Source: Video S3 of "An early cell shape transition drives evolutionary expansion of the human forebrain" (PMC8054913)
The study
The authors grow cerebral organoids from human, gorilla and chimpanzee pluripotent stem cells by the same method and compare early neural progenitors, before neurons are made.

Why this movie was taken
It is part of the live imaging of progenitors inside whole, untreated organoids. A few cells are labelled with GFP delivered by a Sendai virus (greyscale, bright on black), so single cells can be followed; unlabelled neighbours are invisible. SiMView light-sheet microscope, one image every 5 min; single panel. Day 3 means three days after neural induction. The clock is hours:minutes, from -03:15 to 30:55, with 00:00 a reference point set by the authors. Scale bar 20 µm.

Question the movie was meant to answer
What do the shape and processes of individual labelled progenitors do over time, and how long is their cell cycle?

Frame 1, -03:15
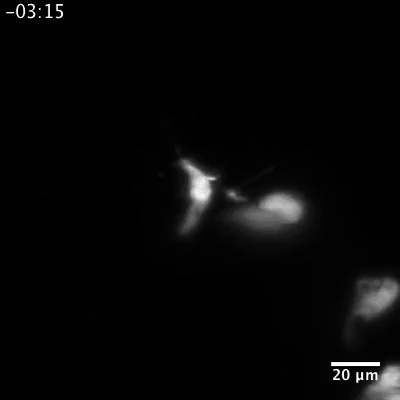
Neural progenitors in an early organoid form a pseudostratified neuroepithelium, in which each cell normally spans from an apical surface, held by junctions to its neighbours, to a basal surface. In such epithelia the nucleus moves basally for S phase and returns apically for mitosis, where the cell rounds up and divides; successive divisions therefore time the cell cycle. Early neuroepithelial cells are column-like and expand by symmetric division, and later they become radial glia with slender processes. The movie tests how individual progenitors hold or change shape through this cycle. GFP fills only the few infected cells, so the dark space is probably packed with unlabelled tissue.

At the start, the labelled cells differ in shape. The central cell has a swollen body about 8 µm wide, probably holding the nucleus, between two thick processes; one continues as a faint thread, and a short spur leaves the body. Its neighbour has a broader, ovoid body, roughly 18 by 13 µm, beside a dimmer extension that could be its own process out of focus or a second cell. A small labelled fragment with a fine filament lies between them, its owner unclear. No cell is clearly in division, and apical and basal ends cannot yet be assigned.

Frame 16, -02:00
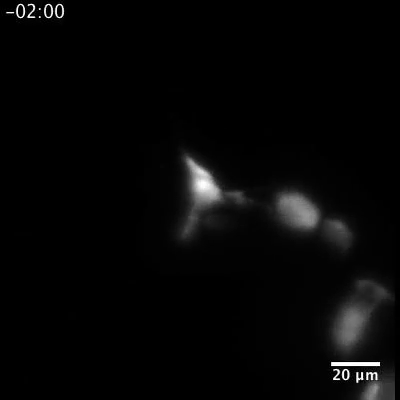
The progenitors are remodelling their shape without dividing. The central cell first loses its swelling, becoming a narrow column by about -02:50 to -02:35, then regains a bright body that bulges sideways by -02:25. It is now three-pointed, its new corner reaching the small fragment. Such a fast change probably reflects cytoplasm, and perhaps the nucleus, shifting along the cell while actomyosin reshapes its surface. The fragment is therefore plausibly part of this cell's side process, although it also stretched toward the ovoid neighbour at -02:35, so its owner remains unsettled.

The neighbour's dim "extension" separated from it by -02:50 and then faded, favouring a second cell that left focus. Another dim profile appeared on the neighbour's far side; a focal shift explains this better than division, since no mitotic rounding or cleavage was seen.

The cell farther away moved its main mass about 15 µm toward its former tail, leaving a thin, flared end. This suits interkinetic nuclear migration, but direction relative to the apical surface is unknown and tissue drift may contribute.

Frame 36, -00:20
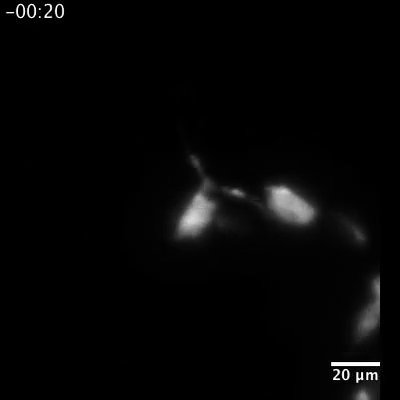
The central progenitor is moving its cell body along its own length, probably by interkinetic nuclear migration. From about -01:25 the mass flows into the lower process. By -00:20 the body, and presumably the nucleus, sits about 14 µm from its former place, leaving a thin, beaded process behind. The cell has not rounded, so this is not yet mitosis.

The farther progenitor has very probably divided. It drew in its elongated shape and rounded to about 16 µm at -01:25, and two smaller, adjoining bodies replaced it by -01:10. They had begun to elongate by -00:35, as daughters rebuilding a columnar shape would. This strengthens the earlier reading of its shift as pre-mitotic migration, and suggests its rounding site lay near the apical surface.

The small fragment stayed put as the central body left, and a filament now joins it to the ovoid neighbour. It is therefore more likely the neighbour's process than the central cell's, as I proposed earlier, though contact with both remains possible.

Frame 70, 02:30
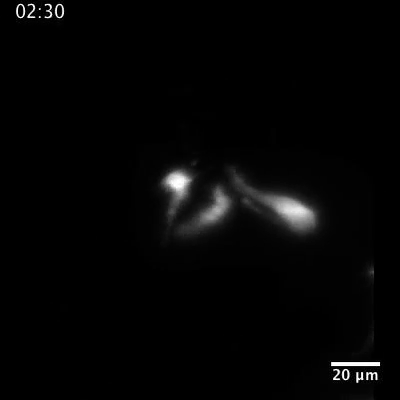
The central progenitor divides, and its two daughters rebuild columnar shapes. The mother rounds within about 5 min into a sphere about 15 µm across by -00:10, stays round until 00:10, is cleft into two lobes by 00:15 to 00:20, and two separable bodies lie there by 01:05. This confirms that its earlier body shift was pre-mitotic migration. Its thin former process fades to a few beads on a faint thread. In human neuroepithelium such processes are withdrawn at mitosis and regrown by both daughters (PMC5290330), but whether a daughter inherits this one is unclear. Clock zero falls while the mother is round, so it was probably set to this mitosis, making the daughters' next divisions the measure of cycle length.

The daughters change outline repeatedly until about 02:00. By 02:30 one has a compact body roughly 20 µm from the division site, and its tail points back toward that site; its sister is a curved column with one end there too. This suggests both keep an apical attachment while their bodies, presumably with their nuclei, move basally.

The ovoid neighbour becomes club-shaped from about 01:05, drawing out a long process without dividing. The small fragment now lies as a short filament beside it, still most likely the neighbour's.

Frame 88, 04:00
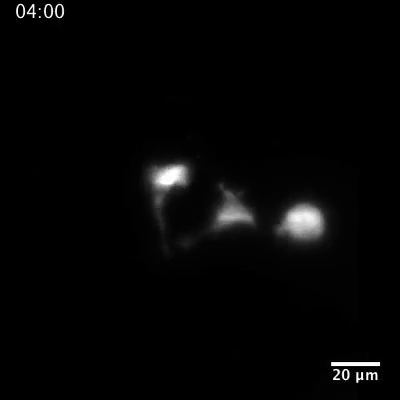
The ovoid neighbour is entering mitosis. Until about 03:00 to 03:30 its mass spreads along its long process, turning the club into a thick column; it then shortens to an ovoid by 03:45 and a sphere about 16 µm across by 04:00. Such fast rounding typically reflects cortical actomyosin tension and osmotic swelling. Only a small spur remains, so the long process was either retracted or became too thin to see. No cleavage is visible yet, and this cell has gone over 7 h without dividing, a lower limit for its cycle. The small fragment has also vanished, which fits its being this cell's process without proving it.

The central cell's daughters stay columnar. One has an angular body on a thin tail about 30 µm long; the sister gathers its mass away from the division site, then spreads into a triangle with fine spikes, probably partly into space its neighbour vacated. Both tails still converge near that site, supporting a retained apical attachment.

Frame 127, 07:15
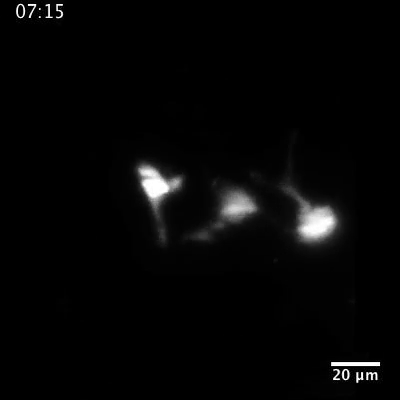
The ovoid neighbour very probably divides. Its sphere develops a furrow by 04:20, giving two joined lobes about 20 µm long together at 04:20 to 04:30, as in cytokinesis. The furrow then disappears into one barrel by 04:45, probably because the daughters overlap in depth, and by 05:05 a bright round part lies beside a dimmer, tapering part. Dark clefts separate two adjoining bodies at 05:55 to 06:00 and again at 06:10, before they merge into one outline by 06:45. Furrow and later clefts together make a single cell re-extending unlikely.

A process grows back quickly from one of the pair. Cytoplasm spreads along it by 05:35, and a spindle-shaped swelling sits there at 06:10 to 06:45. By 07:15 it has thinned to a slender stalk continuing as a filament over 20 µm long, probably as the contents moved on or drained back to the body. The rebuilt process favours retraction or thinning at mitosis, not permanent loss of elongated shape; human neuroepithelial cells likewise withdraw and regrow theirs (PMC5290330).

The central daughters, now 7 h old, reshape repeatedly without dividing. Their tails persist and still end about 8 µm apart near the birth site, supporting apical anchorage.

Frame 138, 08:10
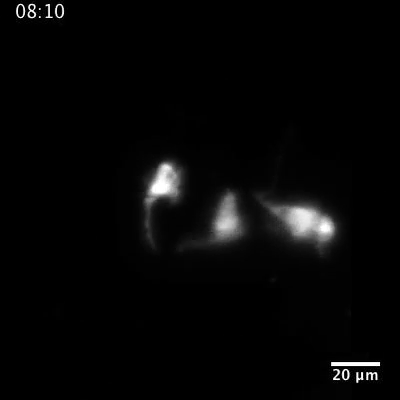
The ovoid neighbour's daughters now begin to separate as they elongate. Their compact mass lengthens from about 07:45, and by 08:10 it resolves into a broad body and a smaller, bright, round one about 7 µm wide with a short spur at the far end. This fits the two cells left by the furrow at 04:20. The slender stalk fades by 07:45, then the broad body pushes a tapered process in roughly the same direction. The faint filament persists nearby throughout, so probably only the thick part of the process was remodelled as cytoplasm drained and refilled it.

The central daughters, now about 8 h old, still show no mitotic rounding. One draws in its side arm and compacts above its thin, curved tail. Its sister absorbs the swelling in its own tail by about 07:35, bends, then narrows into an upright wedge. Both tail ends shift slightly together and stay about 10 µm apart, which fits anchored ends carried by tissue drift.

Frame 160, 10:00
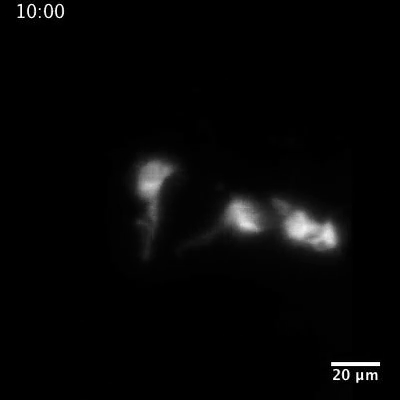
The central cell's daughters, now 10 h old, keep reshaping without mitotic rounding, which raises the lower limit on their cycle. One daughter spreads its mass from the compact body down its tail, forming a curved column by 09:05 to 09:25, then gathers it into a broad body above a beaded, straighter tail by 10:00. Such back-and-forth flow is probably cytoplasm and perhaps the nucleus being squeezed along the cell, rather than one directed migration.

Its sister sends a process toward the neighbour's pair by 08:45, appearing to touch it, although overlap in depth is possible. The body then becomes a spindle and compacts farther from the birth site, leaving a thin tail about 25 µm long. Both tails still end near that site, supporting continued anchorage.

The neighbour's daughters stay pressed together but distinct: a dark seam marks off the smaller end body at 08:40 to 09:00, and two bodies remain evident at 10:00, consistent with a pair. Their tapered process shortens to a knob by 09:05, where the faint filament joins it, strengthening the case that the filament is theirs.

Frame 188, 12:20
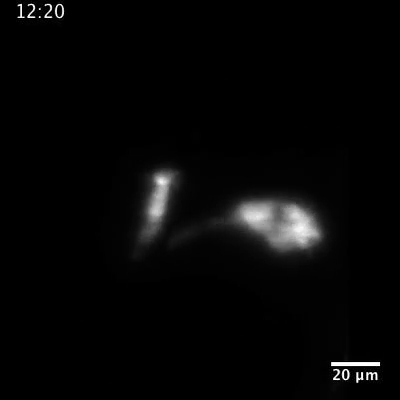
The central cell's daughters are still in interphase, since neither has rounded by 12:20, so their cycle exceeds 12 h. One sends its mass down its tail: the broad body narrows, and its brightest part lies about 10 µm nearer the birth site by 11:10. It then evens out into a column about 35 µm long with a small bright tip at the far end. This could be the start of an apical return before mitosis, but earlier back-and-forth flow makes that only a guess.

Its sister draws out a spike and a side process by 10:25, becoming triangular, then fills out toward the neighbour's pair and meets it by about 11:35. By 12:20 they look like one mass, but a dim seam argues for abutting or overlapping cells rather than fusion. Its tail, about 25 to 30 µm long, still reaches back toward the birth site, so the body reshapes while the probable apical anchor holds.

The neighbour's presumed pair compacts, and its two bodies can no longer be told apart.

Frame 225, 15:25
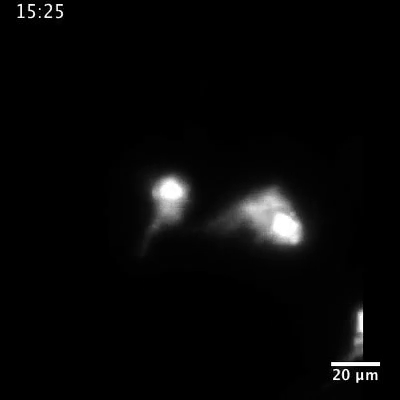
The central cell's daughters are over 15 h old and neither has clearly divided. One gathers its mass away from the birth site by 12:50, opposite to the apical return I guessed, and stays club-shaped on a thinning tail until about 14:55. By 15:25 its body is round and about 15 µm wide, close to its mother's mitotic size, but a dimmer collar and the tail persist. This could be early rounding or another squeeze of cytoplasm.

Its sister and the neighbour's pair are now easier to separate, strengthening the case against fusion. The brighter material, probably the pair, curves around the dimmer body by 13:20 to 13:55, then compacts to about 12 µm, as soft cells moulding to each other would. The tail continues from the dimmer body, probably the sister. It stays slender until about 14:55, then thickens near the body as its far end fades, probably as cytoplasm enters it, perhaps beginning a move toward the birth site.

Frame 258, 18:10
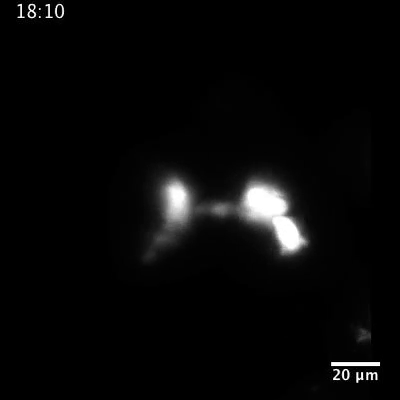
The central cell's daughters are still in interphase at just over 18 h, so their cycle is longer than that. The first was not entering mitosis at 15:25: by 15:55 its rounded body turns angular and puts out a brief side spike, and by 17:45 to 18:10 it is a column with a thicker tail, probably as cytoplasm moves back down the cell.

Its sister pulls its spread body together as its broad tail narrows to a wavy process by 15:55. A second bright body appears beside the first at 16:20 to 16:25, in or over the dimmer sister; it could be the sister condensing, as concentrated GFP would look, or the second cell of the neighbour's pair. The process straightens, about 20 µm long with a swelling, probably a packet of cytoplasm. It now points at the first daughter's body, its visible end over 20 µm from that cell's tail tip, which weakens my shared-anchor reading unless its end is too dim to see.

The two bright bodies part by 18:10, one of them at the base of the process. Both were already present at 16:25 and no cell rounded between, so this is not a division, but which is the sister stays open.

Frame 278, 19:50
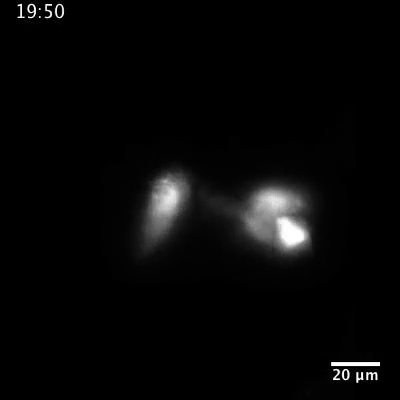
The central cell's daughters remain in interphase, putting their cycle above 19 h 50 min. The first daughter pushes cytoplasm into its tail by 18:25, becoming a slender curved column with a hooked far end. It swells at the bend by 19:00, then broadens into a club about 35 µm long, its hook absorbed and its tail fading. Softer focus exaggerates this widening, but the cell keeps its taper, so it is not mitotic rounding.

The bright body at the base of the process resolves by 18:25 into a bright cap and a dimmer part, from which the process extends. The cap is probably the neighbour pair's second daughter, as bright as the first, and the dimmer part the sister; uneven thickness of one cell would look similar. The cap dims by 19:50, probably flattening or leaving focus, while the dimmer material wraps around the remaining bright cell, as soft neighbours mould together. The process dims, but still reaches toward the first daughter.

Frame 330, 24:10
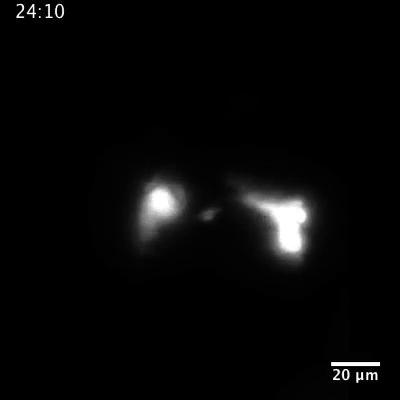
The central cell's daughters still show no clear division at just over 24 h, so if none was missed their cycle exceeds a day. The first daughter draws its club into a dense rod by 20:35, probably concentrating its cytoplasm, with a tail that thins and swells again until 22:45. It puts out a brief thread from the opposite end at 22:00, then shortens. By 24:10 a bright core about 10 µm wide sits in a dimmer rim. This could be early rounding, but the persisting tail and its false start at 15:25 argue for caution.

The sister and the neighbour's pair pack together as the dim, spread material contracts and brightens, though part of this may be refocusing. The cleft at 23:25 separates bodies already distinct at 19:50, so it does not show division. The sister's probable process bends, then straightens and thickens at its base by 24:10, as cytoplasm entering it would do.

A fragment about 7 µm long, distinct from 22:45, lies between the groups; it may be a process segment, its owner unknown.

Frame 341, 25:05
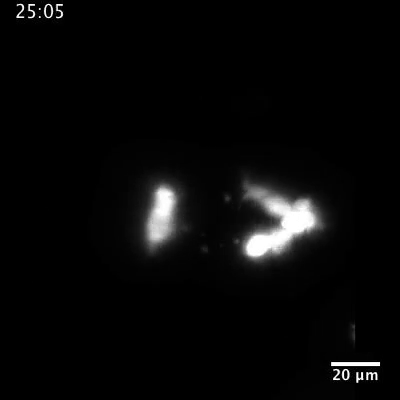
The first daughter has again not entered mitosis, so if no division was missed its cycle now exceeds 25 h. Its dense core spreads into the dimmer rim by 24:35, then the cell narrows to a column about 28 µm long by 25:05, probably as cytoplasm flows back along it. The rounding I flagged at 24:10 was therefore another temporary squeeze.

The sister and the neighbour's pair open out quickly. One bright body shifts about 10 µm toward the first daughter between 24:55 and 25:05, mostly in the last 5 min, drawing a neck behind it, while the rest stays packed at the base of the sister's probable process. No sphere or cleavage precedes this, so it is not mitosis. A cell re-extending a process is possible, but so abrupt a shift, with small dots already scattered nearby, would also suit a cell pulling loose or beginning to break up. A small third lobe at the junction fits three cells.

The isolated fragment stretches into a thread toward the sister's process by 24:45, then only scattered dots remain. It may have been that process's thin tip, which beaded and broke or left focus.

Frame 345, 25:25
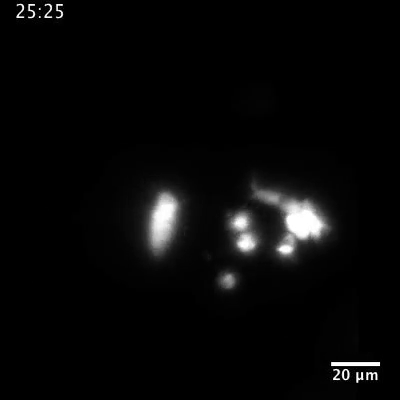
One cell in the mixed group is very probably dying by apoptosis. The lobe and neck that had swung out at 25:05 break within 5 min into several unequal bodies, one already separate below the rest. By 25:25 three isolated bodies, mostly 6 to 8 µm wide, have rounded and dimmed, while a fourth still hangs from the main mass on a short stalk. Division would give two similar daughters after rounding. Here, actomyosin contraction and blebbing probably split the cell into membrane-bound apoptotic bodies, which still hold GFP, unlike a cell that has simply burst. The abrupt shift at 25:05 was therefore probably the start of this collapse.

The sister's probable process stays joined to the bright mass, so the dying cell is more likely one of the neighbour's pair, though this is unproven. Viral or light stress could contribute.

The first daughter becomes a smooth spindle about 24 µm long without mitotic rounding, so its cycle still exceeds 25 h if no division was missed.

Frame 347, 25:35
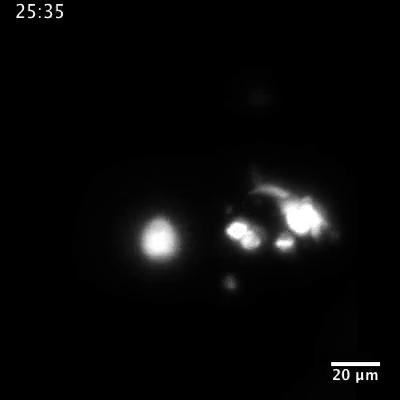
The first daughter is probably entering mitosis at last. Within 10 min its 24 µm spindle shortens to a nearly round body about 15 by 17 µm, close to its mother's mitotic size. The end opposite its former tail retracts by about 10 µm and the tail end advances by about 4 µm, so the body shifts about 8 µm toward the presumed apical side, where mitosis is expected. In zebrafish retina such brief directed moves to the apical side precede mitosis, while interphase movement is largely random (PMC2791877). No tail or collar remains visible, unlike in the false starts at 15:25 and 24:10. No cleavage is visible yet; if it follows, and no division was missed, about 25.7 h separate its mother's rounding from its own.

The dying cell's fragments continue to separate from the mixed group. The fourth body's stalk thins, then disappears, leaving the body detached. Two others come to lie against each other, while the lowest shrinks and dims, through leakage, engulfment by unlabelled neighbours or loss of focus. The sister's probable process stays joined to the lobed bright mass, so at least one cell there probably still keeps its shape.

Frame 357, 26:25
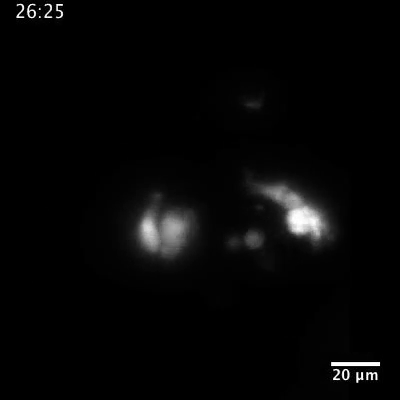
The first daughter divides, completing the cycle that began with her own birth. She is fully round by 25:40, lengthens at 25:50, shows two lobes by 25:55, and is two cells with a dark cleft between them by 26:05 to 26:10. Her mother was cleft into two lobes at 00:15 to 00:20, so from division to division the cycle lasted about 25.6 h. She divides about 13 µm from where her mother did, ignoring tissue drift, which fits a return to the same apical zone. The new daughters turn from an oblique pair to lying side by side, an arrangement that would let both keep apical contact, as in symmetric expansion, though fate cannot be read here. By 26:25 one is a narrow column regrowing a thin process, away from the presumed apical end, while the other stays broad.

The apoptotic fragments fade or disappear until mainly one round body remains, fitting GFP loss or clearance by unlabelled neighbours, though the field also dims overall. The sister's probable process thickens by 26:00 and then looks banded, probably as cytoplasm flows into it unevenly, suggesting its owner survives the nearby death. The sister has not visibly divided.

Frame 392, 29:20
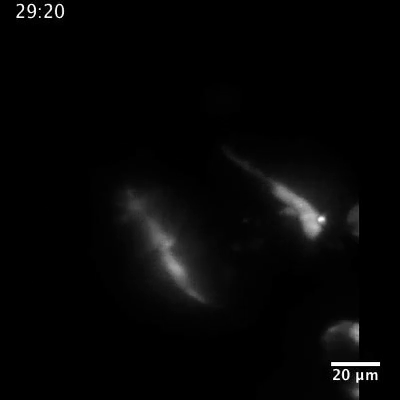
The newborn daughters re-elongate within about 3 h of division and lose their side-by-side arrangement. They slide past each other until, by 28:20, one tapered body lies beyond its rounder sister, whose process of about 30 µm runs the other way. That process starts as a short stub on the body at 27:10, reaches out faintly within about 10 min, shortens and lengthens again, and is continuous and thick by 28:25. It could be new outgrowth, as human neuroepithelial daughters show after mitosis (PMC5290330), or a thin inherited process refilling with cytoplasm, which its speed would suit; refocusing could contribute. By 29:20 the body's mass has flowed into it, while the tapered daughter's mass spreads back in the same direction, so the two overlap. The process extends well beyond the mitotic site on the side I called apical, so that polarity is now doubtful.

In the mixed group, a bright mass pulls away by 26:55 and is cut by the field edge at 27:25. A dense sphere then shrinks to about 3 µm beside the surviving column, suggesting further cell fragmentation, while nearby debris largely disappears. The survivor, probably the sister, stretches to about 50 µm; it has not visibly divided, though the cut-off view could hide division. Labelled profiles newly entering at the edge have unknown origin.

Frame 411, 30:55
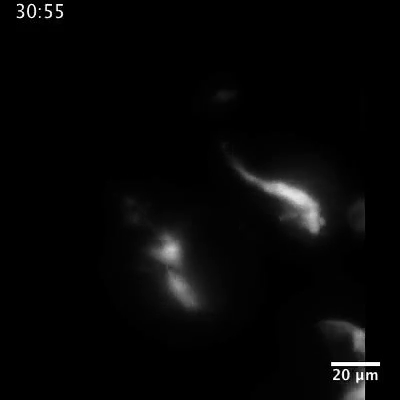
The first daughter's two progeny, almost 5 h old, end as two compact bodies after moving their contents the same way along one line. The tapered daughter empties the end that lay beyond her sister: her spread mass gathers about 20 µm away into a wedge by 29:35 and rounds to roughly 12 µm, leaving faint patches that are probably her old, thin process. Her sister keeps her mass inside the long process, so that flow was sustained for over 1.5 h; the body shortens and fills toward a tip that barely shifts, as an anchored end would. Because the two had overlapped shortly before, a swap of identity cannot be wholly excluded. They overlap again at 30:40, then a narrow cleft reappears; this is not a new division.

The surviving cell in the mixed group, probably the sister, keeps its long process as cytoplasm gathers at its base. The dense sphere beside it dims, and a second bright spot is visible briefly; these may be apoptotic debris being degraded or engulfed.

The movie ends with one complete cycle, about 25.6 h; the sister shows no division in over 30 h, though some could have been hidden.

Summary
Early neural progenitors keep an elongated, apparently anchored shape while moving their contents along it, then round up to divide. Virally delivered GFP showed this in a few cells. The central progenitor shifted its body about 14 µm (-01:25 to -00:20), probably by interkinetic nuclear migration, rounded by -00:10 and was cleft by 00:15 to 00:20. Its daughters rebuilt columns with tails toward the birth site, probably apical anchors, although later process directions made this polarity uncertain. For a day both reshaped repeatedly; the first compacted at 15:25 and 24:10 without dividing. It rounded at 25:35 to 25:40, about 13 µm from its mother's mitotic site, divided from 25:55, and its progeny elongated before compacting again.

A farther progenitor very probably divided by -01:10. The ovoid neighbour rounded at 04:00, showed a furrow at 04:20 and very probably divided, regrowing a process by 05:35. A cell in the group formed by its daughters and the sister very probably died by apoptosis around 25:05 to 25:25. A long-process cell, probably the sister, survived to 30:55.

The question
The movie answers the question partly. For shape, the answer is fairly clear: interphase cells mostly stay elongated, as at 07:15, but their bodies and processes change within minutes to hours. Processes shorten or become too thin to see at mitosis (-00:10, 04:00, 25:40) and reappear afterwards (05:35, 26:25), as reported for human neuroepithelial cells (PMC5290330). Lasting conversion to a slender radial-glial shape was not shown.

For cycle length, one cell gives about 25.6 h, from cleavage at 00:15 to 00:20 to cleavage at 25:55, assuming correct tracking and no missed division. For comparison, human neuroepithelial cells in fetal tissue ranged from 23 to 46 h (PMC5290330). The sister showed no division in over 30 h, but cell overlap and field-edge cropping could hide one. One cycle gives no average and supports no species comparison.

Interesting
1. The first daughter compacted at 15:25 and 24:10, then re-elongated, whereas at 25:35 she shifted about 8 µm, rounded without a visible tail and divided. In zebrafish retina, interphase nuclear movement is mostly random and only brief directed moves precede mitosis (PMC2791877), so the false starts may be such random excursions; neighbour squeezing or pulsatile actomyosin could drive them. I am confident of the shape changes, not the cause. Nuclear, membrane and myosin reporters with mild ROCK inhibition would test it.

2. One progenitor broke into rounded bodies within about 20 min (25:05 to 25:25), which later faded. This is very probably apoptosis, either normal culling or stress from virus or light; her identity and the fragments' clearance are uncertain. A live caspase reporter, labelled neighbours, and uninfected or low-light controls would help.

3. After the 25:55 division, one daughter put out a stub at 27:10 that became a thick process of about 30 µm by 28:25, and her contents then moved into it and stayed to the end. She may have grown a new process or refilled a thin inherited one; the movie cannot tell these apart, and refocusing could exaggerate the change. Membrane-targeted GFP, an apical-junction marker and full image volumes would decide.

